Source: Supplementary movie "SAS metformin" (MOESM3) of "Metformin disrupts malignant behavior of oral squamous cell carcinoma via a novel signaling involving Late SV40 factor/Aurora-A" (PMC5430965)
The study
The authors treat human oral squamous cell carcinoma lines with metformin, a drug for type 2 diabetes, and test its effects on growth, cell cycle, migration and invasion, and on the proteins Aurora-A and LSF.

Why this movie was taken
It follows live, asynchronous SAS oral cancer cells in 10 mM metformin; a companion movie shows SAS cells in the control condition (PBS). Cells were seeded on chambered cover-glass for 24 hours before treatment and kept in normal growth conditions on an inverted microscope. Single grey panel; no fluorescent marker or dye is mentioned. The methods state a spinning disk confocal system, but the frames look like transmitted-light relief images, so the exact contrast mode is unsure. Images were taken every 30 min; the movie has 84 frames, with no clock printed, so the total duration is not confirmed. Scale bar 0.1 mm.

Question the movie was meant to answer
How do SAS cells behave and how does their number change over time in the presence of metformin?

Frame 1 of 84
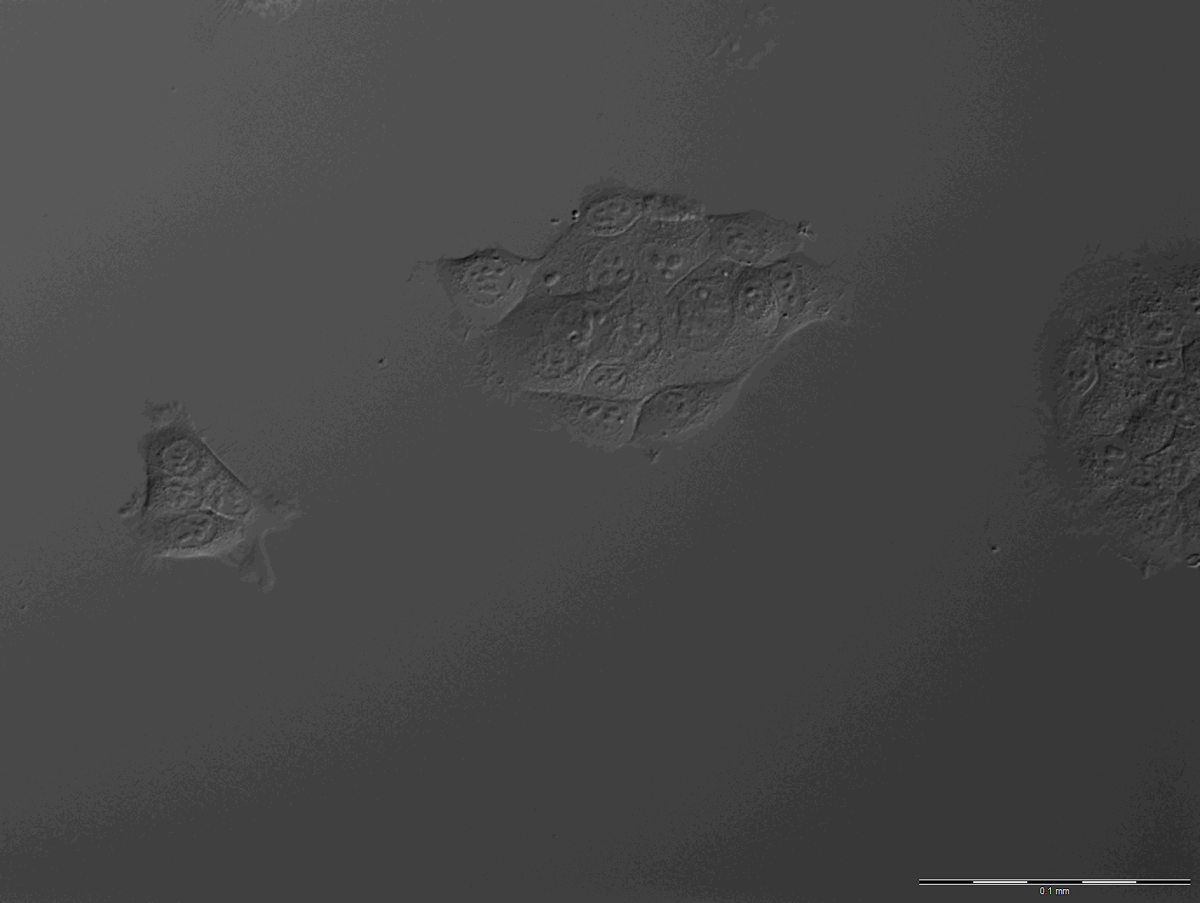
SAS cells are carcinoma cells that keep an epithelial habit: they adhere to one another, spread on the glass and grow as flat islands, which enlarge by division and by movement of the cells at the rim. Three main islands are in view, one with about four cells, a central one with roughly fifteen and a larger one only partly in the field, with bare substrate between them to grow into. In a dividing cell, the flat body would round up, split and respread, so mitosis can be followed without a label.

Metformin is known from other work to inhibit mitochondrial complex I, lowering ATP supply and often activating AMPK, which restrains mTORC1-driven growth. The study asks whether it also acts through Aurora-A, a kinase needed for mitotic entry and spindle assembly, and the transcription factor LSF; this movie can show only the resulting behaviour.

At this point the cells look healthy and in interphase. Their nuclei are oval with prominent nucleoli, a sign of active ribosome production, and none is clearly rounded for mitosis or blebbing. Thin lamellae fringe the islands, while the smooth concave edges between anchored corners of the central and small islands suggest contractile actin under tension. Any effect of 10 mM metformin is not yet visible.

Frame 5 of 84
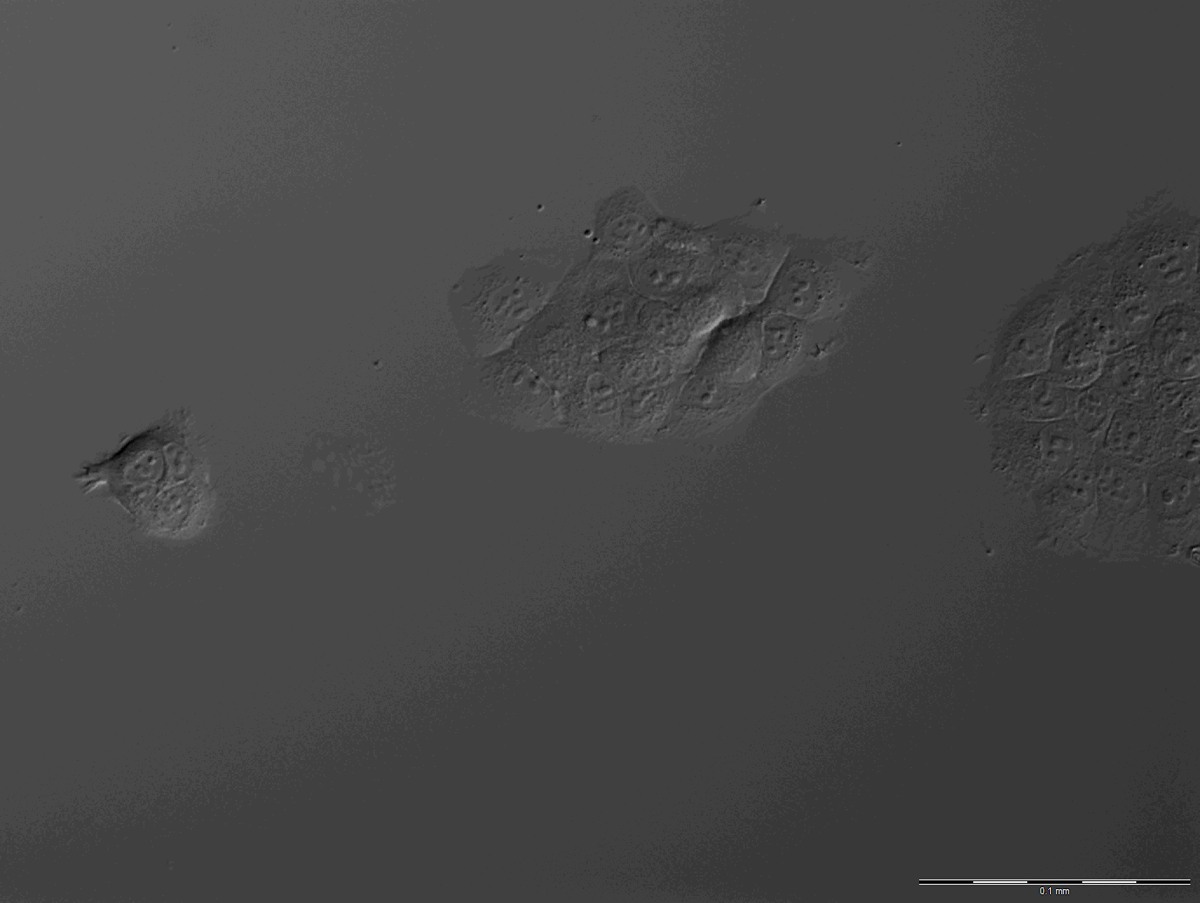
The islands are remodelling actively in about two hours of metformin, so the cells still have enough ATP to run their actomyosin and adhesions. The four-cell island stays joined while its outline goes from triangular to compact to elongated and back, and it wanders about 30 µm and returns. It drops old anchors and sends out new lamellae and fine fibres, some of which are probably retraction fibres.

In the central island, the inner cells draw together and heap up against one another, with one doming high, then most flatten again, leaving a raised ridge. Contraction pulling through cell junctions probably causes this. The domed cell could instead be entering mitosis, but I see neither condensed chromosomes nor daughters. The concave rims fill as edge cells spread, relaxing the tension inferred earlier.

The large island's free edge advances roughly 20 µm over bare glass. No clear division or death is visible, so metformin's effect on proliferation cannot yet be judged.

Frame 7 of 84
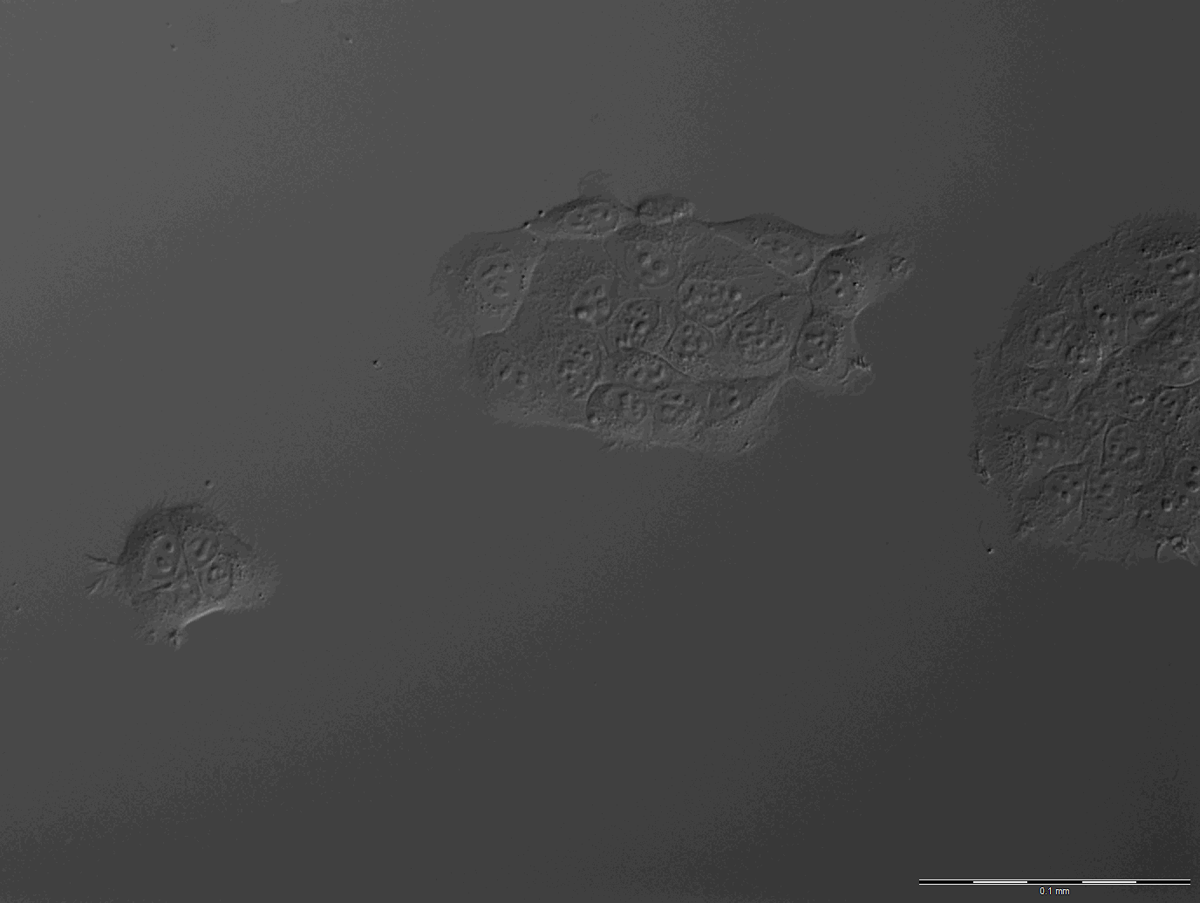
The domed cell has settled back into the central island's sheet. The ridge is gone within half an hour, and flat cells with intact nuclei occupy its place. This fits a passing contraction, probably released as actomyosin relaxed and rim cells respread. Mitosis cannot be excluded, because neighbouring nuclei with many small nucleoli now lie near where the dome stood and could be daughters, but no cleavage was seen. About 18 nuclei can now be made out, and flattening probably exposed some that were hidden in the heap, so the count alone is not evidence of division.

Tension now sits at the rim. Two upper edge cells narrow and lie along the border, perhaps squeezed by a contractile actin cable, while cells at the end facing the large island pull concave arcs between anchored protrusions.

The four-cell island migrates about 35–40 µm in an hour as one unit, leaving probable retraction fibres behind, so its junctions hold while its adhesions turn over. The large island's edge barely moves. At about three hours, metformin has not stopped motility, and no division or death is confirmed.

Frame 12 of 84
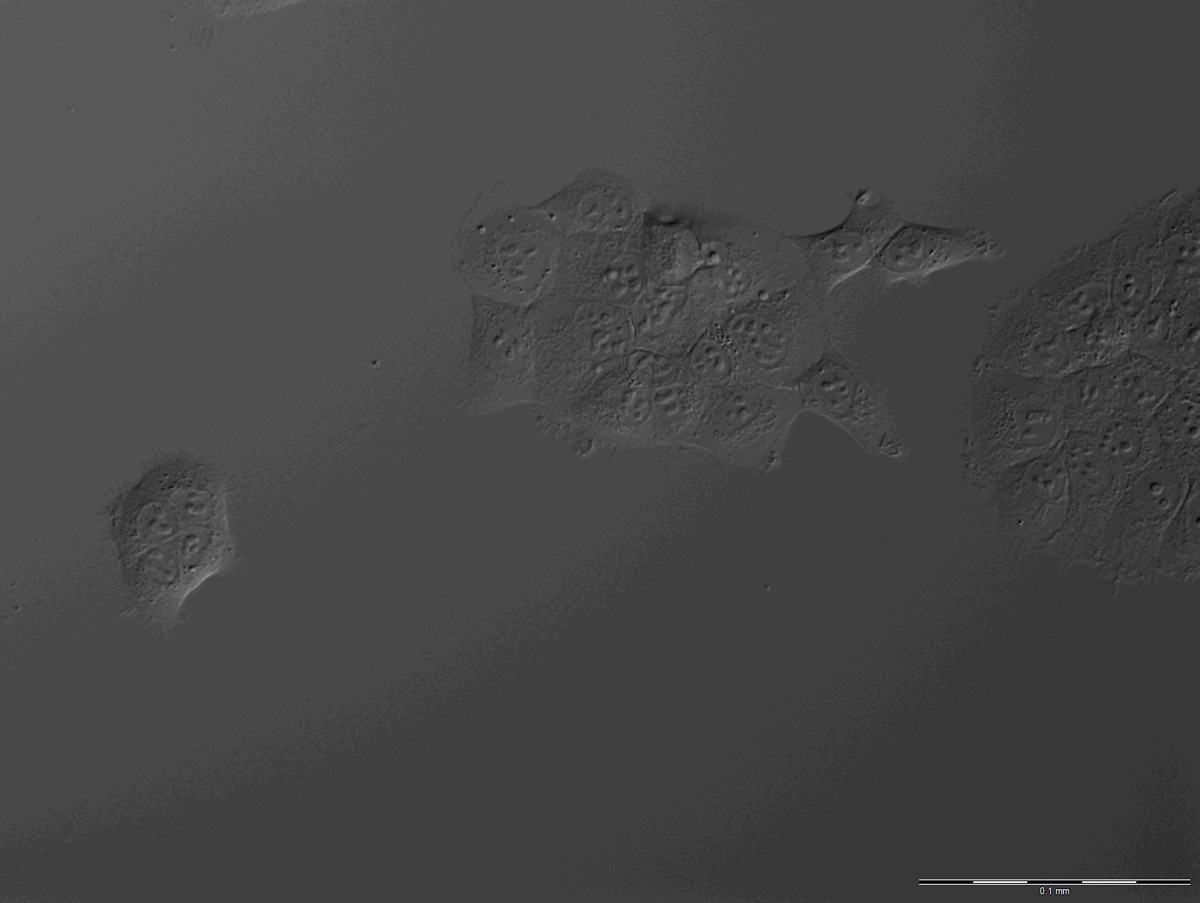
The central island is partly scattering on the side facing the large island, as rim cells become leaders. The two cells of its upper corner stretch into spindles and move about 25 µm outward in single file, still joined to each other and tethered to the sheet by a narrow neck. A third cell parts from them and reaches out separately below, leaving a deep concave bay. Lamellae at the tips probably pull against junctions that stretch or yield, so local traction now exceeds cell-cell cohesion. Whether they sense the neighbouring island is unknown.

Just beneath the narrow cell on the upper rim, a flat cell with one nucleolated nucleus rises within half an hour into a granular, bulging body and stays raised into the next frame. Its nucleoli disappear as it rises, which is expected as a nucleus is dismantled for mitosis, so it is the first likely mitotic cell. I see no chromosomes or separated daughters yet.

The four-cell island keeps changing shape and wandering, with little net travel and still four nuclei. At about 5.5 hours, metformin permits vigorous motility, and one cell has probably entered mitosis.

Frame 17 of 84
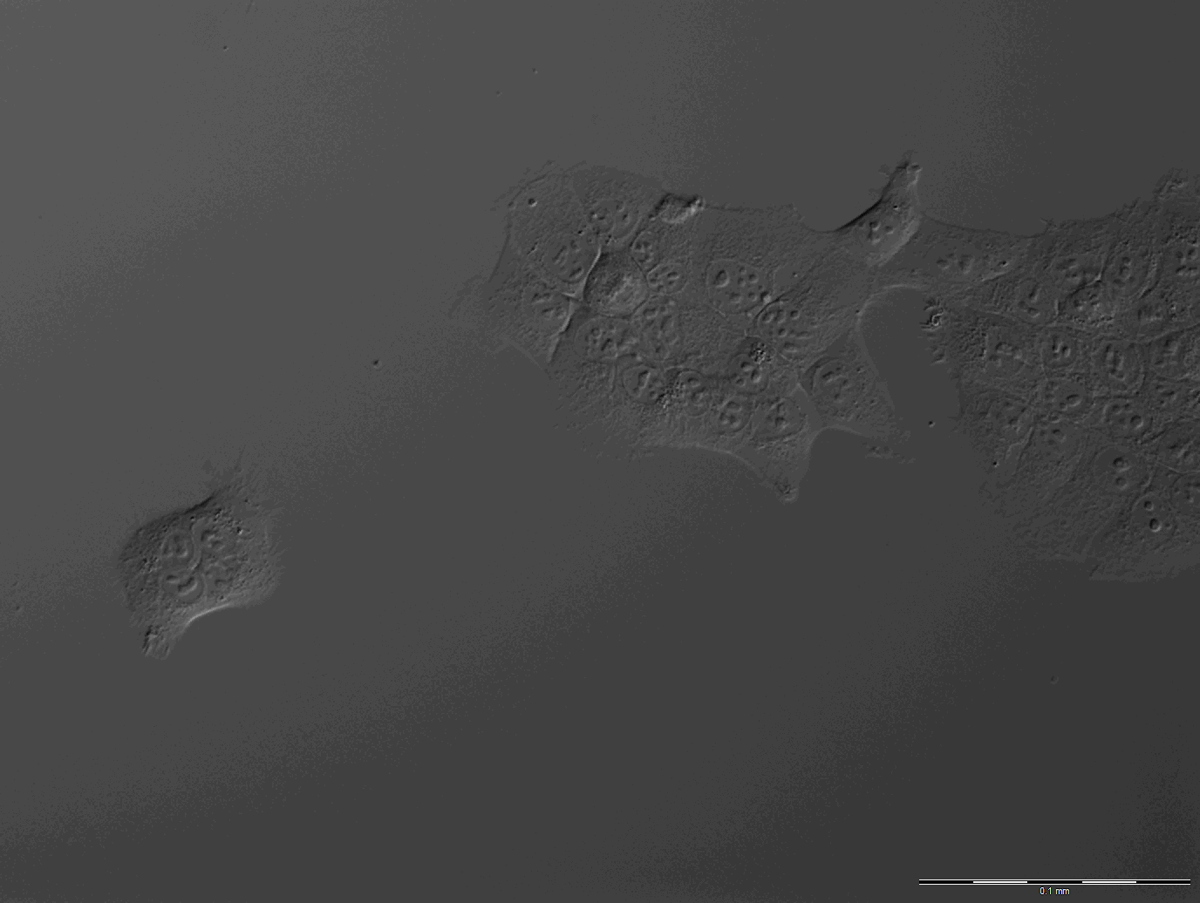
Two islands have joined. The outer leader cell reaches the large island within about 1–1.5 hours, then stops stretching as a spindle and flattens into a broad bridge as the large island's edge spreads to meet it. Probably cadherin contacts formed at the touch and quieted its free lamella, but no junction protein is visible. The smooth arcs above and below the bridge suggest actin tension now carried from one island to the other. The second spindle cell stays raised, with its protrusion pointing away from the bridge, while the lower leader broadens without reaching the large island.

The raised cell below the central island's upper rim has probably divided. It flattens within half an hour, and by about 7 hours two small nucleolated nuclei lie side by side where there had been one, though no furrow was seen. The compact lump above it is the narrow rim cell, which persists.

Deeper in the central island, another cell's nucleoli fade, and half an hour later it has rounded to about 20 µm, with granular contents, beside a taut ridge: a strong candidate for mitotic entry. The four-cell island keeps reshaping and rearranging its four nuclei. At about 8 hours, metformin still permits migration, spreading and probably division.

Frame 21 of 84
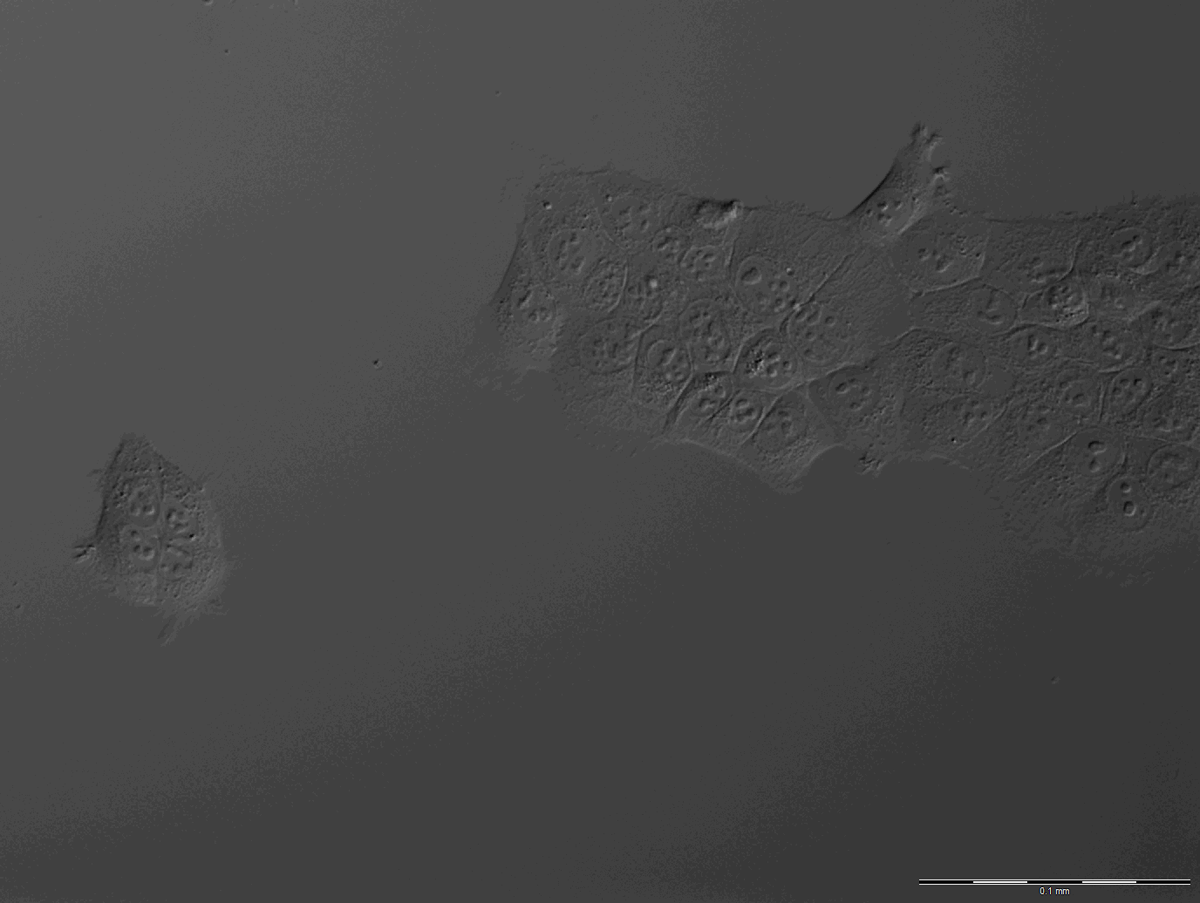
A cell inside the central island now divides after about 9 hours in metformin. The rounded, granular cell stays up for about an hour, then becomes two-lobed, and half an hour later two flat cells face each other across a straight new boundary. Their nuclei are small, and one lacks clear nucleoli at first, as expected while daughter nuclei re-form. Cleavage itself fell between frames, but rounding, loss of nucleoli and two cells in place of one make mitosis much likelier than contraction.

The two islands also behave as one sheet. The bay beneath the bridge closes within about an hour, as the lower leader and the large island's edge spread across roughly 30 µm of bare glass and meet. Cell outlines then continue across the former gap, and the lower rim becomes a shallow arc. Lamellar crawling, probably helped by contraction along the concave rim and new junctions, would close it this way. The second spindle cell stays raised and tethered, still reaching outward, and the small lump on the upper rim persists.

The four-cell island drifts about 15–20 µm with all four nuclei intact. At about 10 hours, spreading and joining add covered area faster than this division adds cells.

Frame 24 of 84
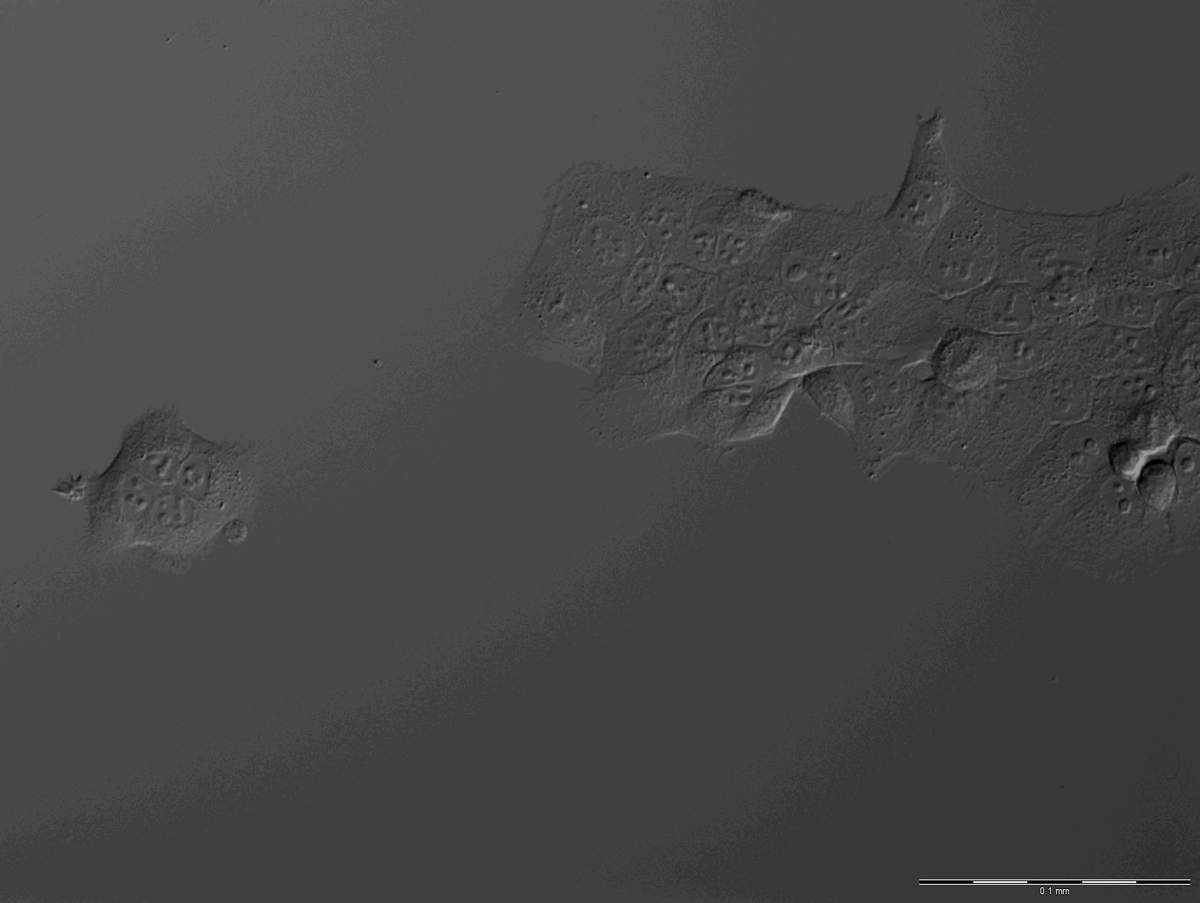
SAS cells keep completing mitosis after about 11 hours in 10 mM metformin, and this is the first division with cleavage plainly visible. At the central island's lower rim, a flat cell becomes a smooth ball about 20 µm across within half an hour, a paired, cleft body in the next frame, and then two cells respreading on either side of a notch in the rim. Cortical actomyosin and osmotic swelling probably drive the rounding, and an actomyosin ring the cleavage, though neither chromosomes nor spindle are resolved. Success here means Aurora-A function was sufficient in this cell; it cannot show whether division has slowed across the population.

A second cell, in the large island, domes up and half an hour later two raised balls stand there with a deep groove between them, probably new daughters. Another in the joined sheet is now partly rounded, its nucleoli having faded half an hour before, a candidate for mitosis.

The four-cell island keeps reshaping, with four nuclei. A body roughly 9 µm wide appears beside it and then lodges at its margin, perhaps a drifting cell fragment rather than a daughter.

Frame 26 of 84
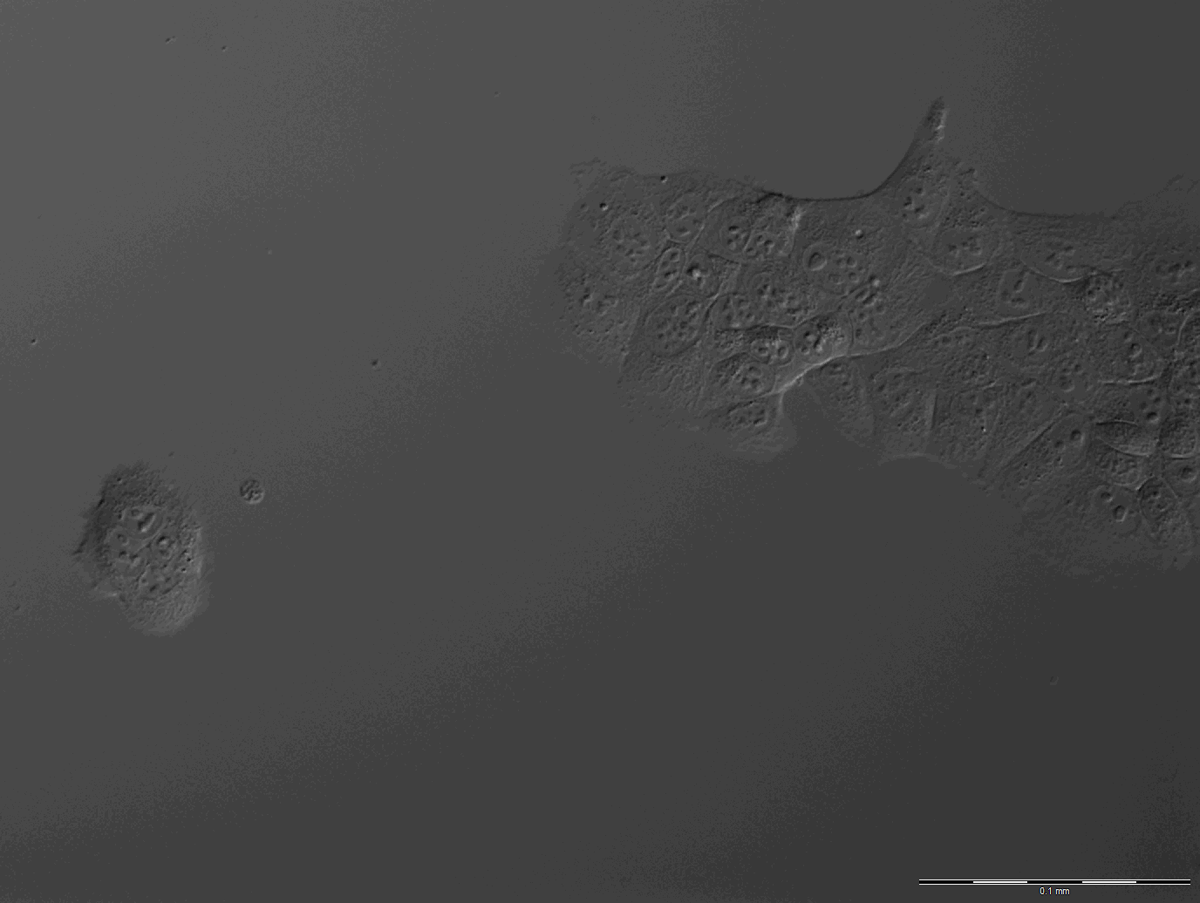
The paired balls in the large island now settle into the sheet, completing another probable division. Within an hour they flatten into small, closely packed cells with sharp borders, some with visible nucleoli, as expected of daughters regaining adhesion and leaving mitosis. More than two small cells are raised at that spot, so a neighbour may have divided or been pulled up too. The pair at the lower rim also keeps spreading either side of the notch. The partly rounded candidate flattens within half an hour; the fading of its nucleoli before it rose fits mitosis, but I cannot assign daughters, so contraction remains possible.

A smooth ridge runs from the notch into the joined sheet, and the upper rim draws into a deeper arc toward the outstretched spindle cell. Both probably carry actomyosin tension, while the sheet's free end pulls back roughly 15 µm.

The four-cell island compacts into an oval and moves about 25 µm, leaving the small body behind; this favours a loosely attached fragment over a daughter. At about 12.5 hours, division, spreading, contraction and migration persist in metformin.

